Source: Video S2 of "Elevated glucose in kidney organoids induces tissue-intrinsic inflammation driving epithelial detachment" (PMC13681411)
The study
The authors grow kidney organoids from human pluripotent stem cells in adherent culture, switch mature organoids (day 18-21 of differentiation) to media with different glucose concentrations for six days, and examine the nephron cell types.

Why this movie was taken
To follow one living organoid over time. It was made from WTC11 iPS cells whose endogenous PODXL carries a C-terminal GFP tag. PODXL is strongly expressed in organoid podocytes but can be expressed by other cells. Left panel: PODXL-GFP (green). Right panel: phase contrast. Both are described as single optical sections at 20x. Organoids were tracked in 11 mM (standard) or 33 mM (high) glucose; no concentration is printed in the frames shown. File order suggests 33 mM, but this is unsure. Images were taken before treatment, 3 h after, then every 24 h to day 6; labels run from Pre-Treatment to Day 6. The file repeats about 7 distinct images. Scale bars 25 µm.

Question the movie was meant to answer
Do the distribution of PODXL-GFP-positive cells and the form of the organoid change over six days in the given glucose medium, and if so, when and where?

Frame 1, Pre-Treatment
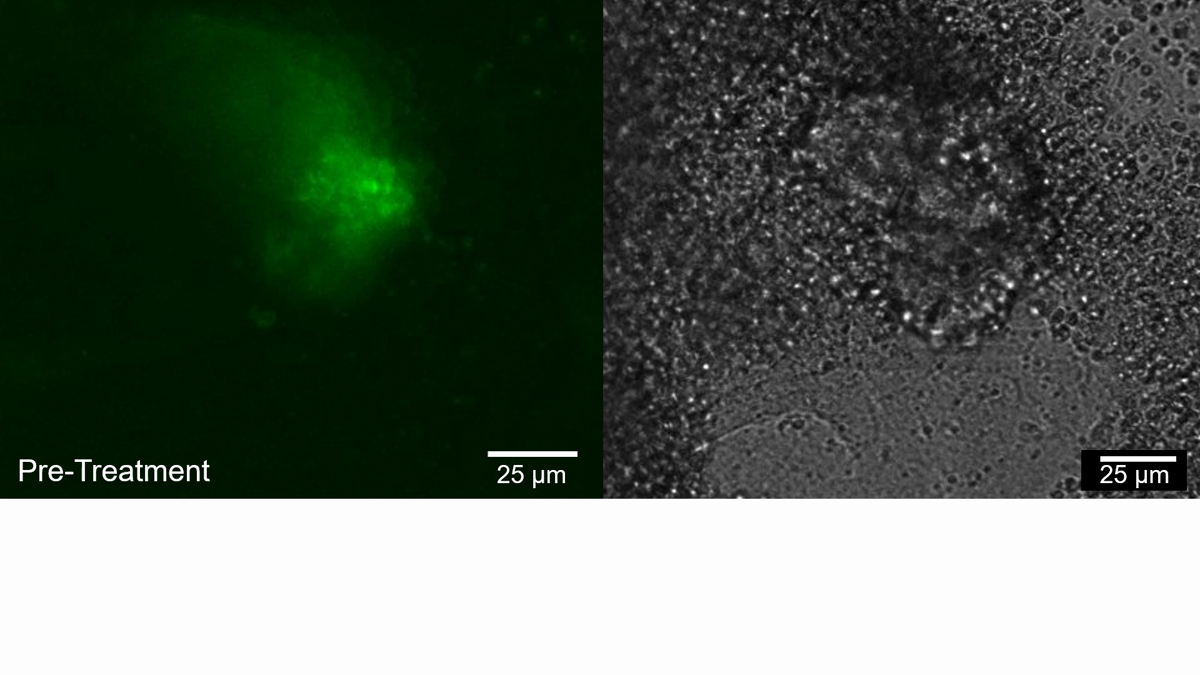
This is a human kidney organoid, a self-organised cluster of nephron-like epithelium in which podocytes normally gather at one end of tubule segments, with stromal cells around them. Podocytes carry podocalyxin (PODXL), a heavily sialylated protein, on their apical membrane. Known work shows that its negative charge repels neighbouring surfaces and that its tail connects to actin through ezrin and NHERF adaptors, helping keep podocyte surfaces apart. Because GFP is fused to the endogenous protein, the signal reports where PODXL is and how much is present, though it does not by itself prove podocyte identity. The experiment asks whether six days in a set glucose medium changes this arrangement through metabolism, stress, cell loss or movement; osmolarity could also contribute.

Before treatment, the organoid is a compact, lobed, refractile body with a clear border against a flat, thinly populated area and granular cells around the rest. PODXL-GFP is concentrated in one cluster within the body, its fine mesh of brighter streaks fitting membrane protein on tightly packed cells, probably podocytes. A softer glow around it probably comes from PODXL-positive cells above or below focus. The signal is largely confined to the organoid, but not completely: a hollow ring about 5 µm across lies just beyond the cluster's lower edge, and a few fainter small bodies are scattered farther out. Some loose PODXL-bearing cells or fragments therefore exist before any glucose change, and later spread has to be judged against them.

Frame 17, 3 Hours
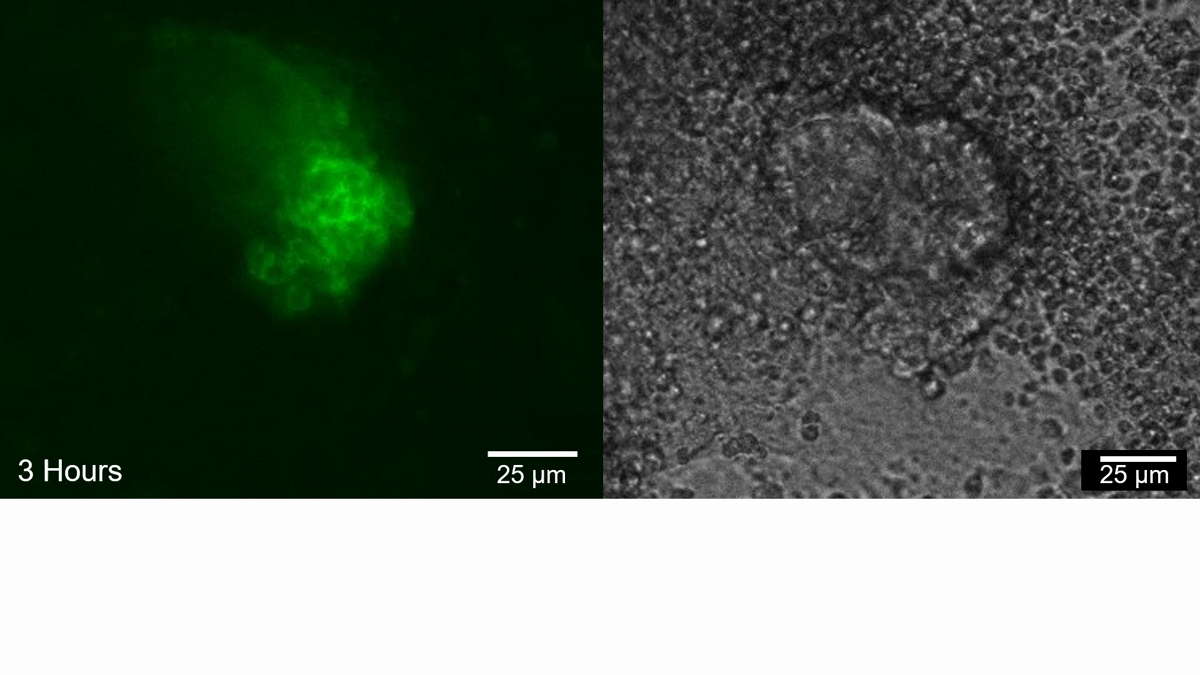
Three hours after the medium change, the organoid keeps its PODXL-positive cells in one cluster at the same side of the body, and loose positive bodies outside it are about as few and faint as before, so nothing suggests early dispersal or loss. The cluster now resolves into a mesh of PODXL-GFP outlines, as expected for a membrane protein on tightly packed cells. At its lower margin, several rings roughly 7–10 µm across appear where there was mostly diffuse glow before. They are probably small rounded cells carrying PODXL around their surface, though tiny lumens or blebs would look similar.

The sharper lobes and granular cells in phase contrast point to a different focal plane, so the brighter cluster need not mean more PODXL. The rings support the earlier reading of that glow as out-of-focus positive cells. The lone ring outside the cluster before treatment is no longer seen, which a focus change also explains. Three hours is enough for glucose or osmotic signalling and membrane trafficking, but probably too short to make new podocytes; no clear glucose response is visible yet.

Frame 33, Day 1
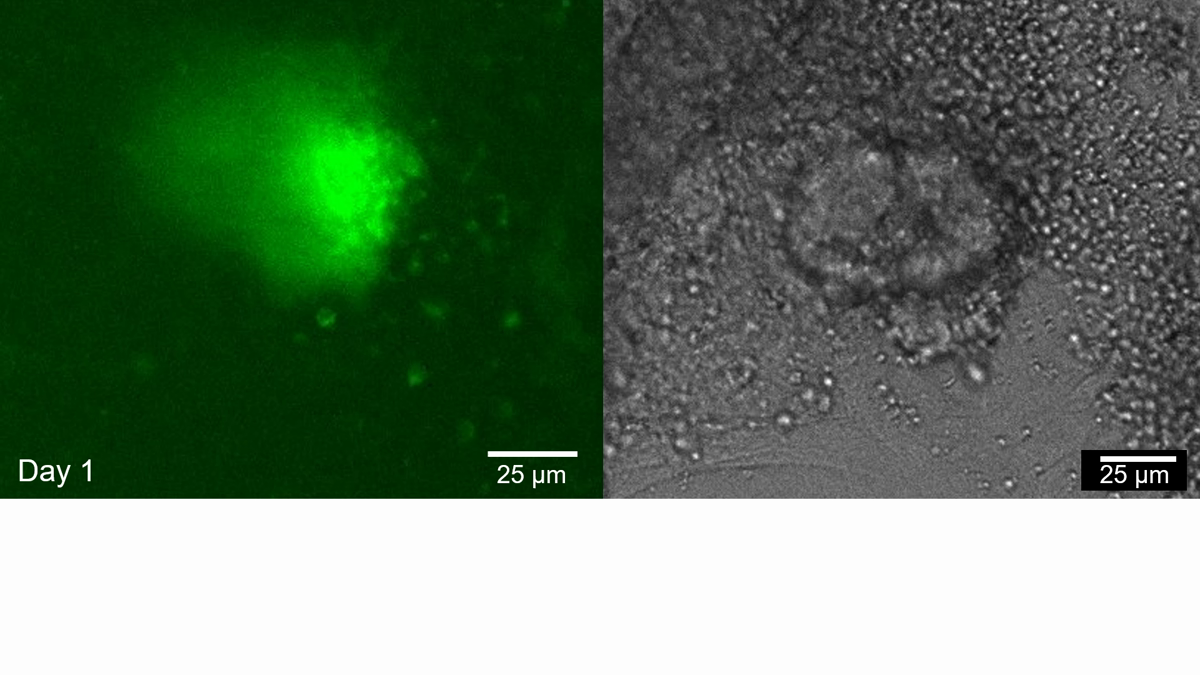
In the image labelled day 1, PODXL-positive bodies outside the organoid have become brighter and easier to see: distinct spots and at least one hollow ring, about 5 µm across, sit up to roughly 30 µm beyond the cluster's lower and outer edges. The ring fits PODXL-GFP on the surface of a small rounded cell or a membrane fragment. This is at most an early sign of release, because a few such bodies already lay outside before treatment, and once the stronger exposure or display scaling is allowed for, their number has hardly risen. Focus on the plane where loose bodies settle would also make them clearer. Cells moving out, or local cells switching on PODXL, are alternatives.

Most PODXL-positive cells remain in the original cluster, and the lobed body persists, so the organoid is not breaking apart. The rings at the lower margin at 3 h are no longer resolved, but the core is now partly saturated and surrounded by glow, which would hide them whether or not any cells had left. Around the body, the granular cells have thinned and the sparse area has widened, suggesting cell loss or rearrangement there too. The brighter, blurred cluster does not show more PODXL.

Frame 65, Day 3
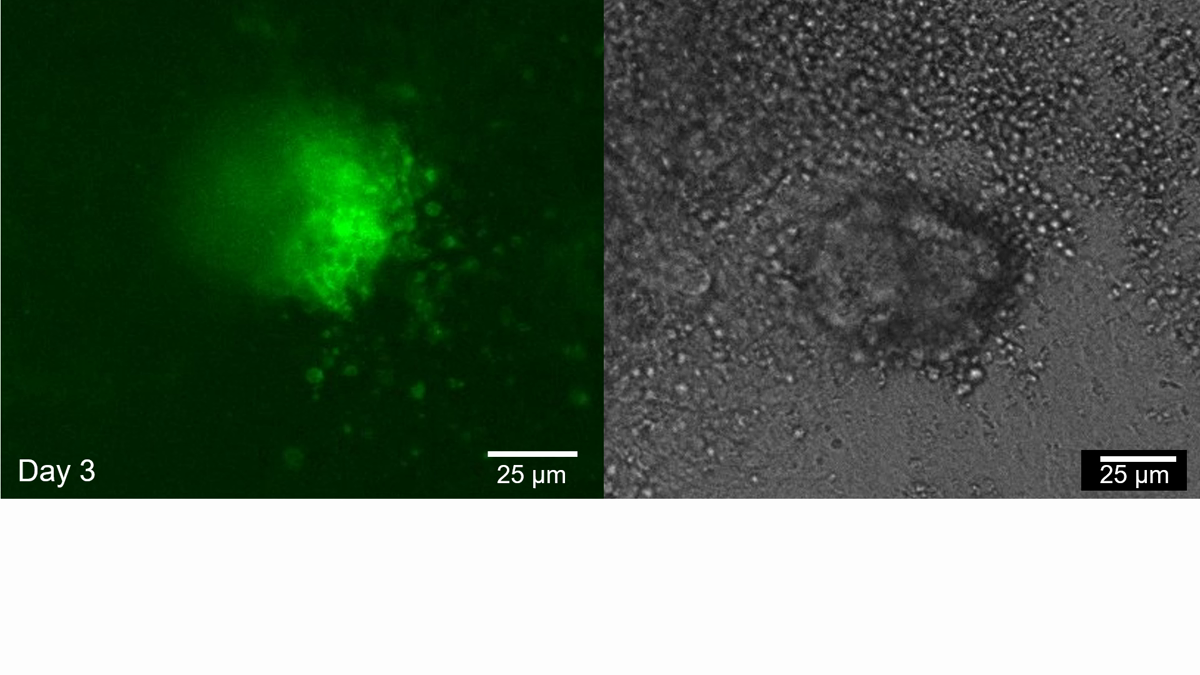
By day 3 the PODXL-positive cluster loosens at its edge, and this is the first clear dispersal of positive material. Its outer margin frays into separate round bodies, and two to three times as many lie beyond it as on day 1, about half within 20 µm and most of the rest within 50 µm. The background is darker than on day 1, so display brightness does not explain the increase, although sharper focus may reveal some bodies. The step cannot be timed within the interval: the image labelled day 2 is the day 1 image repeated, in both channels, so only one of those days was really seen and it is unknown which.

Most bodies are 3–5 µm across by the printed bar. That alone does not make them fragments, because rounded cells around this organoid are also only about 3–6 µm by its bar, while similar cells in the study's companion movie measure about 8–10 µm; the scale here may be understated. Whole rounded cells, blebs and pieces of dying cells all remain possible. Their closeness to the frayed edge favours release over surrounding cells switching on PODXL.

The cluster's core keeps its mesh of PODXL outlines, so many cells remain packed together. The organoid body persists, but its lobes are less distinct and the granular mass below it has mostly gone. Weakened adhesion or cell death probably contributes; without a matched control, neither can be assigned to glucose.

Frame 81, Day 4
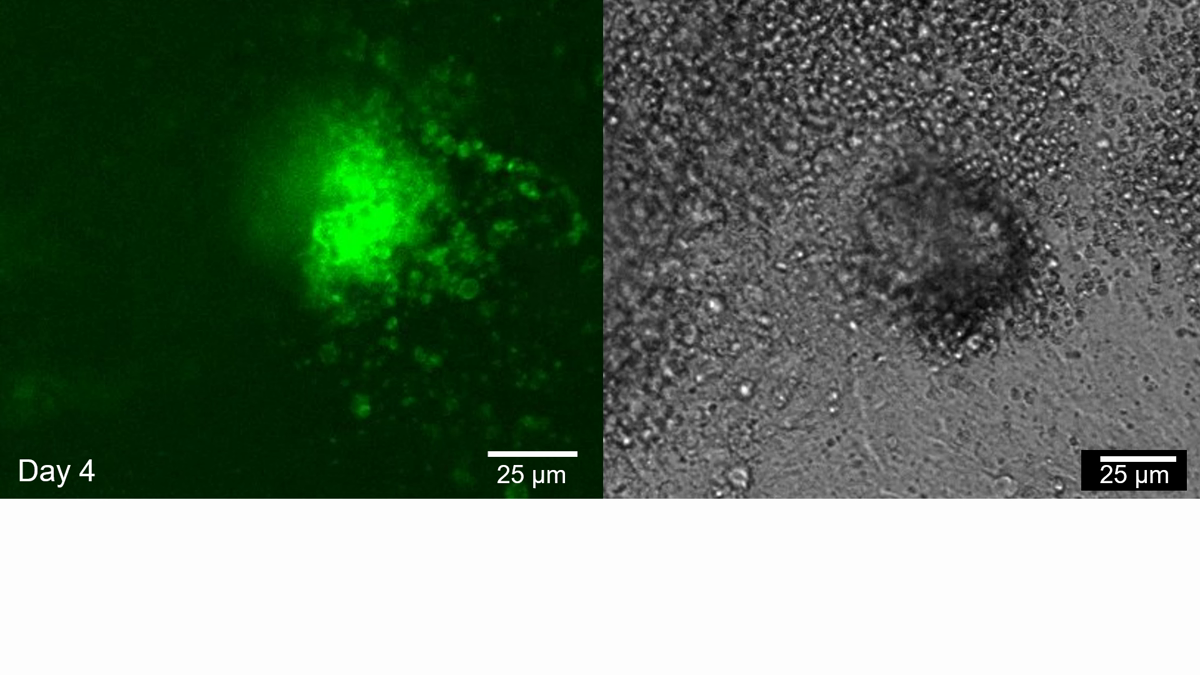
Between day 3 and day 4 the visible organoid body narrows while many more PODXL-positive bodies gather around the cluster. The body goes from roughly 75 to 55–60 µm and becomes a darker, rounder mass, and the diffuse PODXL glow on its inner side shrinks. Loss of cells from the body, tighter packing, or both could explain this, though a different focal plane could also hide its inner part. The remaining core is now partly saturated, so its brightness cannot be read as more PODXL.

Outside, distinct bodies rise by about two thirds, and nearly all the gain is within 30 µm of the cluster; they do not lie farther out than on day 3. They now surround the upper outer side as well as the lower one. There a new curved chain of ring-like bodies, mostly 4–6 µm across by the printed bar, reaches about 40 µm from the cluster. The bodies may be attached along a cell border or matrix strand, or be small cells leaving in file; a chance row within so many bodies cannot be excluded. Hollow outlines still fit PODXL on membranes, but cannot separate living cells from blebs or apoptotic fragments. Granular cells also thin on the lower inner side, so remodelling extends beyond the PODXL-positive cells.

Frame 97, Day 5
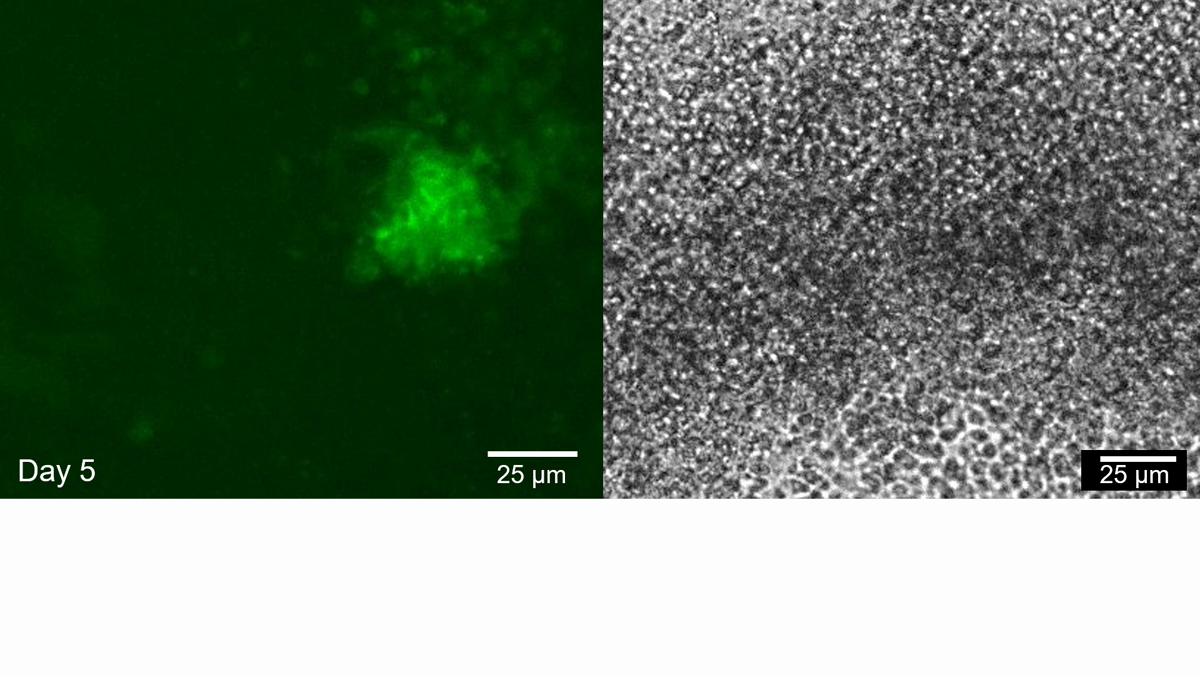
By day 5 the PODXL-positive cluster looks smaller and the organoid can no longer be recognised as a separate body, but the whole scene has changed in ways that make collapse an unsafe reading. The bright cluster spans roughly 35–40 µm, its bright area is about a quarter less than on day 4, and its core is no longer saturated although the background is not darker. This fits further loss of PODXL-positive cells or protein, but a different optical section would also shrink and dim it. Fine streaks persist, so some membrane-bearing cells probably remain packed together.

The ring-like bodies below the cluster and the curved chain are gone, while blurred positive bodies now lie almost entirely above and beside it, and the cluster itself has shifted outward by about 20 µm. Loosely attached cells or fragments could have washed away, been cleared or left focus, but a whole population changing sides within a day is more easily explained by a moved field, a tilted organoid or another plane.

In phase contrast, granular cells fill the formerly sparse area, with a cobblestone-like patch below. Regrowth this extensive in one day is unlikely; a changed focus or field is more probable, so organoid collapse is not established.

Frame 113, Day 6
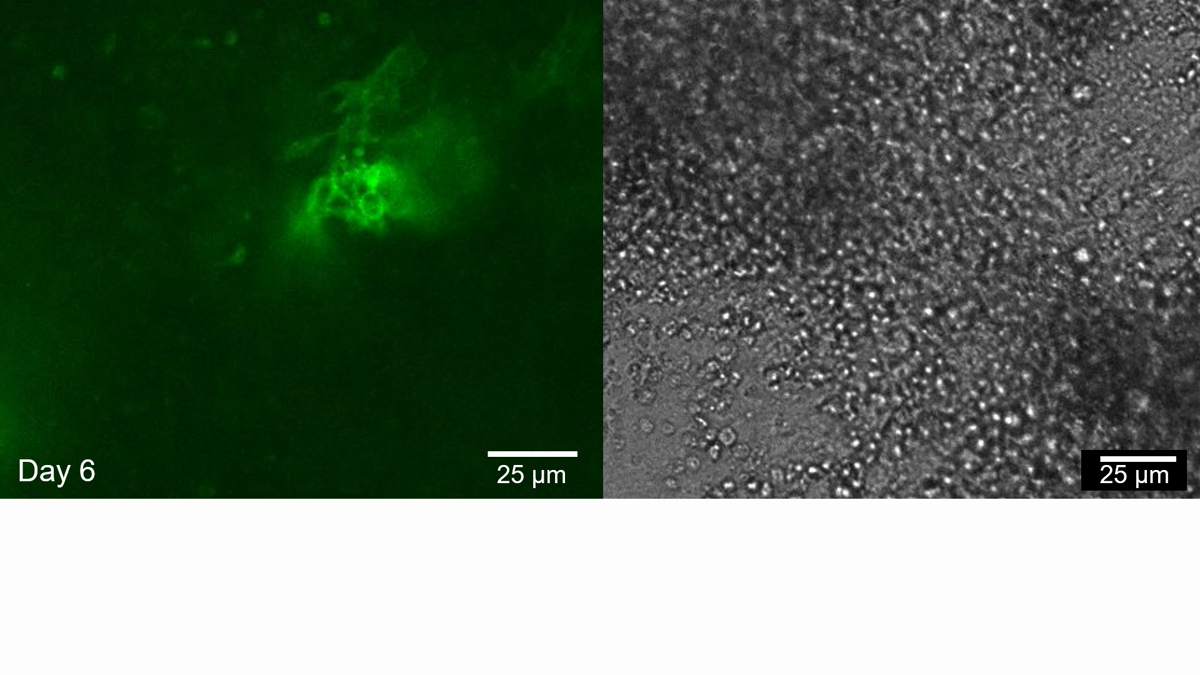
In the day 6 image the PODXL-positive cells form a small, open group of rings with thin extensions, unlike the compact, streaked patch of day 5. If this is the same cluster, its packed arrangement has opened up; the surroundings leave that uncertain. The bright core spans about 25–30 µm, and its largest rings, roughly 7 µm across by the printed bar, share walls like foam. They could be rounded cells outlined by PODXL, or small lumens or swollen vacuoles lined by it. From the core, ragged strands and a faint sheet reach about 35 µm. Their continuous membrane signal fits cells flattening and spreading out, as podocytes with thin projections do when they migrate from organoid glomeruli in culture (PMC6279764), more than the loose bodies seen earlier, though stretched remnants of dying cells are possible. A broad glow beside the core shows some positive material remains out of focus, so total loss cannot be measured.

In phase contrast, open ground with separate rounded cells is visible again, so the filled field of day 5 was probably not regrowth. But the open patches and dark masses do not match the day 4 layout, and the PODXL glow, which lay mainly on the inner side through day 3, now extends from the outer side. The organoid may have turned, or this may be another plane or region. A last stage of disorganisation is possible here but not shown.

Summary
Kidney organoids group podocyte-like cells into clusters within nephron-like epithelium. In podocytes, PODXL's negative charge and its links to actin are known to keep apical surfaces apart. PODXL-GFP reports where this protein is, not cell identity by itself.

Before treatment and at 3 h, most PODXL signal forms one packed cluster in a lobed organoid, with a few faint positive bodies already outside it. In the day 1 image these bodies are brighter, but hardly more numerous once exposure is allowed for. By day 3 the outer edge frays and two to three times as many bodies surround it, while the core keeps its mesh. By day 4 the visible organoid is narrower, bodies rise by another two thirds, mostly close to the cluster, and a curved chain reaches about 40 µm. At day 5 the cluster is smaller and the organoid unrecognisable; at day 6 a small group of rings carries strands and a faint sheet.

Weakened adhesion, detachment of whole cells, blebbing and cell death could all explain the loosening. The phase-contrast surroundings match poorly after day 4, and loose bodies and glow change sides of the cluster, so days 5 and 6 may show another focal plane, orientation or field.

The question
Partly answered. PODXL-positive material does change distribution: it is largely confined before treatment and at 3 h, and clearly more dispersed on days 3 and 4, first along the outer and lower margins and on day 4 also the upper outer margin. The organoid stays recognisable through day 3 and is narrower and rounder on day 4. These frames are the best evidence. The onset cannot be placed, because the day 2 image is identical to the day 1 image in both channels; one label must be wrong or a filler.

Days 5 and 6 suggest further loss and disorganisation, but the changed surroundings leave collapse unproven. Single sections and varying brightness prevent true cell counts or measuring PODXL. Printed sizes are uncertain: the 25 µm bars differ in length between panels by about 16%, and rounded cells look two to three times smaller than in the companion movie. That second organoid also shows scattered positive bodies beside cohesive clusters, faintly from its third image and strongly in its last, but its glucose level is not printed either, so it is no control. The movie cannot show that glucose caused the change.

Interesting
1. The released bodies are mostly 3–5 µm across by the printed bar, and many are hollow. That is well above the 0.1–1 µm range used for podocyte microvesicles (PMC12549580), and similar to the rounded cells around this organoid. They may therefore be whole rounded cells or apoptotic bodies rather than shed vesicles. The study's text with the companion movie reports intact nuclei and ZO-1 in detached podocytes, and viable podocytes are known to detach in disease (PMC8645964). Confidence: moderate for membrane-bound bodies, low for whether these are whole or alive. Test: nuclear and annexin V labels with hourly z-stacks and a checked scale.

2. Bodies gather on the cluster's outer and lower sides on day 3, and on day 4 some form a curved chain. Local loss of adhesion or a matrix track could guide release, though the organoid may hide bodies on its other side. Confidence: moderate for the asymmetry, low for guidance. Test: image laminin, integrin and F-actin in whole-depth stacks.

3. On day 6, rings about 7 µm across share walls, and strands and a sheet extend from them. This could be vacuolation or small lumens, with surviving cells spreading. Confidence: low, because the field may differ. Test: LAMP1, ZO-1, nephrin and viability staining, with glucose and mannitol osmotic controls.

